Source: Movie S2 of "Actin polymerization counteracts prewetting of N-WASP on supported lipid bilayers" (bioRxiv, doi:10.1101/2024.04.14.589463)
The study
The authors use purified proteins, without cells, to study how N-WASP, a member of the actin nucleation pathway found in the C. elegans oocyte cortex, behaves in solution and on artificial membranes, with and without actin.

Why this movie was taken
It is part of the basic description of the C. elegans N-WASP protein (WSP-1) at a membrane, in a single-colour recording with no actin listed among the components. Recombinant His-tagged WSP-1 (100 nM, described as about the physiological concentration; 10% labelled with a 488 dye, green, brighter where there is more protein) is in actin polymerization buffer with 150 mM KCl; its MBP solubility tag was cleaved off just before the experiment. The glass carries a supported lipid bilayer with 1% Ni-NTA lipids, which bind the His tag. The bilayer itself is not shown. One panel, a single confocal plane close to the bilayer, viewed face-on. The printed clock runs from 00:00 to 20:00 min; 121 frames, so about 10 s apart. Field of view 20 x 20 µm; no scale bar.

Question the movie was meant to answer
How is WSP-1 distributed on the bilayer over time, and does that distribution change?

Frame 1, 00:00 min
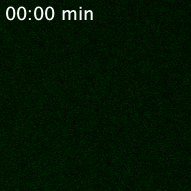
WSP-1, the worm N-WASP, is here stripped down to one protein and a membrane. In cells, N-WASP proteins are typically held autoinhibited until Cdc42 and the lipid PIP2 open them at the membrane, freeing a C-terminal region that binds actin and switches on the Arp2/3 complex to nucleate branched filaments. None of those partners is listed here. The His tag binding Ni-NTA lipids replaces the natural recruitment signals, so WSP-1 can collect from solution onto the bilayer and, if the lipids are fluid, diffuse and meet other copies in the plane. Removing the MBP tag just beforehand takes away a solubilizing partner that could mask self-association. The experiment therefore asks whether tethered WSP-1 stays evenly spread or gathers by itself, without actin to organise it.

At the start, WSP-1 shows no detectable organisation: its signal is very weak and, even brightened eightfold, roughly even across the membrane, with no spot or patch standing out. The fine grain is most likely detector noise rather than clusters. Probably little protein has bound yet, but one frame cannot separate a sparse bound layer from labelled protein in the solution just above, nor exclude assemblies too small or dim to resolve.

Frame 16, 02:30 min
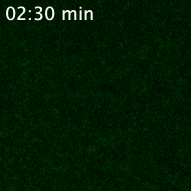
WSP-1 is probably accumulating on the membrane as its His tags capture Ni-NTA lipids. Its signal rises gradually and across the whole field over these two and a half minutes, though it remains very dim. A slow, field-wide gain fits protein arriving from a dilute 100 nM solution and staying bound, with many lipid sites still free. Continued mixing of labelled protein just above the bilayer, or a small focus drift, could also contribute.

WSP-1 has not yet gathered into definite clusters. From about 01:40 its layer looks slightly mottled, with faint patches around a micron across, but these do not clearly hold their place from one time to the next. They could be chance density fluctuations in a sparse, mobile layer, noise, or the first small, short-lived assemblies. If self-association depends on surface density, WSP-1 may simply still be too sparse for stable clusters to form.

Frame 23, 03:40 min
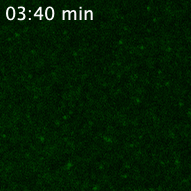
WSP-1 has begun to gather into discrete clusters on the membrane, without any listed partner or actin. Up to about 03:00 its layer is only mottled; a few compact spots emerge around 03:20, and by 03:40 dozens are scattered across the field, most under half a micron wide and so close to the resolution limit. Several keep nearly the same place from 03:30 to 03:40, unlike the earlier mottling, so these are probably real assemblies with little mobility, although others do not clearly persist.

A dim, fairly even WSP-1 signal remains between them. Their near-simultaneous appearance after gradual accumulation fits weak self-association that takes hold once tethered copies are dense enough, with many sites nucleating independently. In other systems, N-WASP clusters on bilayers through multivalent binding to Nck; here WSP-1 would have to bind itself. Clusters formed in solution and then landing, pinning at bilayer defects, or a sharper focus could also contribute.

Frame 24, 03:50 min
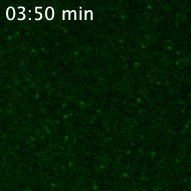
WSP-1 keeps forming clusters while most existing ones hold their place, which strengthens the view that these are real membrane assemblies rather than noise. Nearly all of the brighter clusters from 03:40 can be found again at 03:50, offset together by only about 0.1 µm, as expected from slight sample drift. A His-tagged protein on fluid Ni-NTA membranes diffuses at a few square microns per second (PMC4625048, free-standing vesicles), so a singly tethered copy should travel several microns in ten seconds. These clusters are therefore probably held by many His tag-lipid links, or pinned to the bilayer or glass.

Several compact clusters now stand where none was evident ten seconds earlier. They could have nucleated and grown quickly by capturing nearby WSP-1, or landed preassembled from solution; their sudden appearance cannot decide this. One elongated patch dims strongly, but a change across one time step could be flicker in a small, dim assembly and is not yet evidence that WSP-1 is leaving. No fusion is visible, and the dim WSP-1 signal between clusters is not depleted.

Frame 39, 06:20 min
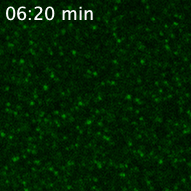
WSP-1 is adding clusters across the membrane faster than it enlarges those already there. Over two and a half minutes they rise steadily from a few dozen to well over a hundred. Many individual spots become modestly brighter, yet most remain near the resolution limit. Continued supply from solution probably keeps starting new assemblies, although preformed clusters landing on the bilayer would look similar.

Many 03:50 clusters can still be matched after a shared shift of about 0.2 µm, so their limited mobility lasts for minutes. That probably explains why close neighbours stay separate, with no clear fusion or coarsening into fewer, larger patches. The clusters are not all permanent, however: some dim strongly in place while others brighten, which suggests that WSP-1 can also leave, though bleaching or focus changes may contribute. A dim signal persists between clusters, but whether it is tethered WSP-1 feeding them remains unresolved.

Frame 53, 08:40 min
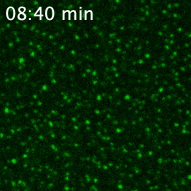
WSP-1 now starts to be drawn out of the dilute layer and into clusters. The dim signal between clusters stops rising at about 06:40 and then turns down, losing roughly a sixth of what it had gained since the start, although total WSP-1 at the membrane is still increasing. Clusters take up the difference: their number grows by more than half, and matched ones brighten by about a third in place, gradually rather than in one jump. Most stay near 0.3 µm wide, so each probably holds more WSP-1 without spreading into a resolvable patch. That is what self-association should do once clusters capture WSP-1 faster than it binds. A sharper focus would also raise contrast, but would not by itself explain the growing total.

The shared displacement is under 0.1 µm, so clusters remain nearly immobile and must grow mainly by recruiting WSP-1 from solution or the surrounding layer, not by travelling and merging. Growth is uneven: in one pair about 0.7 µm apart, one member more than doubles in brightness while the other fades. WSP-1 could be passing between them, but independent gain and loss would look the same.

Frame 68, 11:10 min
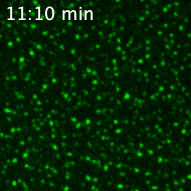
WSP-1 clusters keep gaining protein, now about as much by emptying the dilute layer as by net supply. Total signal rises only about 4% over this interval, yet four in five clusters brighten, typically by a third, while the signal between clusters falls and has lost about 40% of its earlier gain. Rising clusters, a falling dilute layer and a nearly constant total fit WSP-1 redistributing into a dense phase. New clusters are now rare: the count levels off from about 09:00.

Gains and losses do not simply follow cluster size. Some sites barely visible at 08:40 become distinct by 11:10, one of the brightest dims by about a third by 10:20 and only partly recovers, and another peaks around 10:00-10:10 before fading. In classic coarsening, large assemblies grow while small ones vanish; here clusters of all brightnesses strengthen alike and the population does not thin out. Focus and detector noise may add to the fluctuations.

Most clusters remain fixed, with a shared shift below 0.1 µm. A close pair near the middle, about 0.7 µm apart at 08:40, is an exception: its members strengthen and draw slightly closer, to about 0.6 µm, though a clear dip still separates them.

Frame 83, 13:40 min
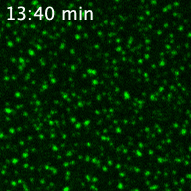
WSP-1 has stopped accumulating overall but is still moving from the dilute layer into clusters. From 11:10 to 13:40 the total signal is flat and cluster number changes little, yet three in four clusters brighten, typically by about 12%, while the signal between them keeps falling, to about 40% of its earlier gain. Binding and loss may be nearing balance as lipid sites fill or free WSP-1 runs down. Bleaching alone would dim the clusters too, so the continued growth points to redistribution, although a focus change could exaggerate it.

Some assemblies strengthen sharply. Two faint or spread-out patches become distinct, roughly twice as bright spots by about 12:50 and persist, which could reflect WSP-1 condensing locally or one site outgrowing its dim neighbours.

The close pair near the middle is now joining. Its members, about 0.6 µm apart at 11:10, draw together to about 0.45 µm, both brighten, and the dip between them nearly fills, leaving an elongated, two-lobed shape that has not rounded up by 13:40. Such approach fits slow coalescence of two assemblies, though WSP-1 building up on their facing sides, near the resolution limit, would look similar. Across the field such joining is rare.

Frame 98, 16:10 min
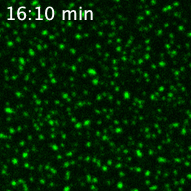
WSP-1 clusters are close to a steady state in number and brightness, while the dilute layer between them keeps thinning. From 13:40 to 16:10 nearly all sites can be matched and cluster brightness changes by only a few percent, but the signal between clusters drops to roughly a quarter of its earlier gain. Total signal slips by 1-2%, as bleaching, loss of free protein or slight defocus would give; clusters that hold their brightness as the layer drains suggest that they still retain or capture WSP-1. Individual sites differ: one strengthens by more than a third from about 15:00, while a strong cluster loses about a fifth after 15:30.

The joined pair near the middle becomes a single oblong patch. The dip between its lobes is gone by about 15:00, their fitted separation shrinks below 0.4 µm, and the patch shortens from about twice as long as wide to about 1.7 times. The merged patch is about as bright as two assemblies together. WSP-1 assemblies therefore probably coalesce and relax, but over minutes rather than seconds, as expected of a viscous or pinned material; near the resolution limit, growth into the gap cannot be excluded. Such joining remains local, without thinning the population.

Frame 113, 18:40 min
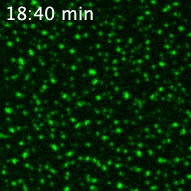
WSP-1 keeps its clustered pattern nearly unchanged. From 16:10 to 18:40 cluster number and brightness show no clear trend, and matched sites shift by less than 0.1 µm. The dilute layer between them still thins slightly and approaches its level at the start of the recording, so most of the diffuse membrane WSP-1 has probably been taken into clusters, bleached or released. Balanced exchange and largely arrested assemblies would look alike; without photobleaching recovery, the movie cannot separate them. Some sites drift in brightness: in an arc of neighbouring clusters, one strong cluster loses about a sixth by 16:50 and does not fully recover, while a faint member strengthens by about half after 17:20. Changes this small may partly be focus or noise.

The merged pair near the middle goes on relaxing. It shortens from about 1.7 to 1.3-1.4 times as long as wide, little different from isolated clusters in the same field, while its brightness holds. That weakens the idea of a rigid, arrested aggregate and fits slow, viscous coalescence. Another large cluster close by stays slightly oblong, so assemblies relax to different degrees, with no sign of field-wide merging.

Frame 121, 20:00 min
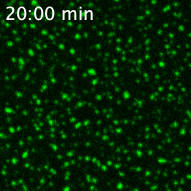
WSP-1 holds its clustered pattern to the end of the recording. From 18:40 to 20:00 nearly every distinct cluster can be matched in place, with no clear trend in number or brightness. Local change is small and partly reverses: a faint site about 1 µm from a bright cluster strengthens after about 19:10, while the faint arc member that had brightened before 18:40 dims again, so single-site changes this late may be flicker as much as exchange. The merged patch near the middle stays slightly oblong, about 1.4 times as long as wide, much like its neighbours.

Overall, WSP-1 goes from a dim, even layer to discrete clusters within four minutes. It adds clusters until about 9 minutes and brightens them until about 14, while the layer between them rises until nearly 7 minutes and then drains almost to its starting level. Total signal levels off at about 11 minutes, so later growth is mainly redistribution. Coalescence occurs but is rare and slow, and the field does not coarsen as a whole. No actin or listed partner is needed, which favours self-association, although bilayer defects or clusters formed in solution could contribute. In other systems, dimerised N-WASP drives Arp2/3 more strongly (PMC3762189), so such clusters could act as nucleation sites; this movie does not test that.

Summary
WSP-1 captured on a bilayer through its His tag gathers into many small, nearly immobile clusters, with no actin or other partner listed. At 00:00 its signal is very weak and even. It rises steadily across the field as protein probably binds from solution, and compact spots emerge at about 03:20. Dozens are present by 03:40-03:50 and well over a hundred by 06:20; the count levels off at about 9 minutes. The dim layer between clusters rises until about 06:40, then falls for the rest of the movie, almost to its starting level. Clusters brighten meanwhile, until about 14 minutes, although the total signal is flat from about 11. WSP-1 therefore probably first accumulates, then redistributes from a dilute layer into a dense phase. Most clusters hold their place. A few neighbours coalesce over minutes, but there is no field-wide coarsening. In oocytes, WSP-1 condensates with F-actin each last only about 10 seconds (PMC9477739); these actin-free clusters persist, which fits a role for actin in dissolving them, not tested here.

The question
WSP-1 starts with no detectable pattern, then becomes punctate across the whole bilayer, and the pattern persists. The movie answers the descriptive question clearly: compare the even signal at 00:00, the scattered clusters at 03:50, the dense field at 08:40, and the largely matching fields at 16:10 and 20:00. The mechanism is answered partly. The delay, the draining layer and the slow coalescence all fit condensation above a critical surface density. Companion recordings point the same way: human N-WASP at higher concentrations forms connected domains across the bilayer and also empties the layer between them, which pinning at scattered defects would not readily explain, and WSP-1 droplets in solution fuse into rounder, larger ones. This movie alone has no bilayer channel or control protein, so defects or landing of preformed assemblies could still seed clusters. Most clusters are near the resolution limit, so true sizes remain uncertain.

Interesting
1. The dim WSP-1 signal between clusters peaks at about 06:40 and drains almost to its starting level by 20:00, while clusters brighten and the total stays nearly constant. Clusters probably pull the dilute layer towards a saturation density. Confidence in the redistribution is moderate to high, because bleaching alone would dim clusters too; focus and loss of free protein remain possible contributors. Test with calibrated TIRF (surface-selective imaging), several WSP-1 concentrations and a non-clustering His-tagged protein.

2. Two clusters near the middle, about 0.7 µm apart at 08:40, draw together, lose the dip between them by about 15:00 and shorten to about 1.4 times as long as wide by 20:00, as bright as two clusters together. WSP-1 clusters may be viscous fluids slowed by pinning. I am fairly confident of the coalescence, less of its cause. Such events are few: only two or three among about a hundred close pairs. Test with photobleaching of part of a cluster, lipid-mobility measurements and super-resolution imaging.

3. From 11 to 20 minutes about a tenth of clusters disappear, mostly the faintest, and about half as many new ones appear, while single sites gain or lose WSP-1 independently. This could be exchange with solution or the surrounding layer, or the start of slow ripening. Confidence is low to moderate, since faint sites also flicker. Test by washing out free protein and adding WSP-1 carrying a second dye.

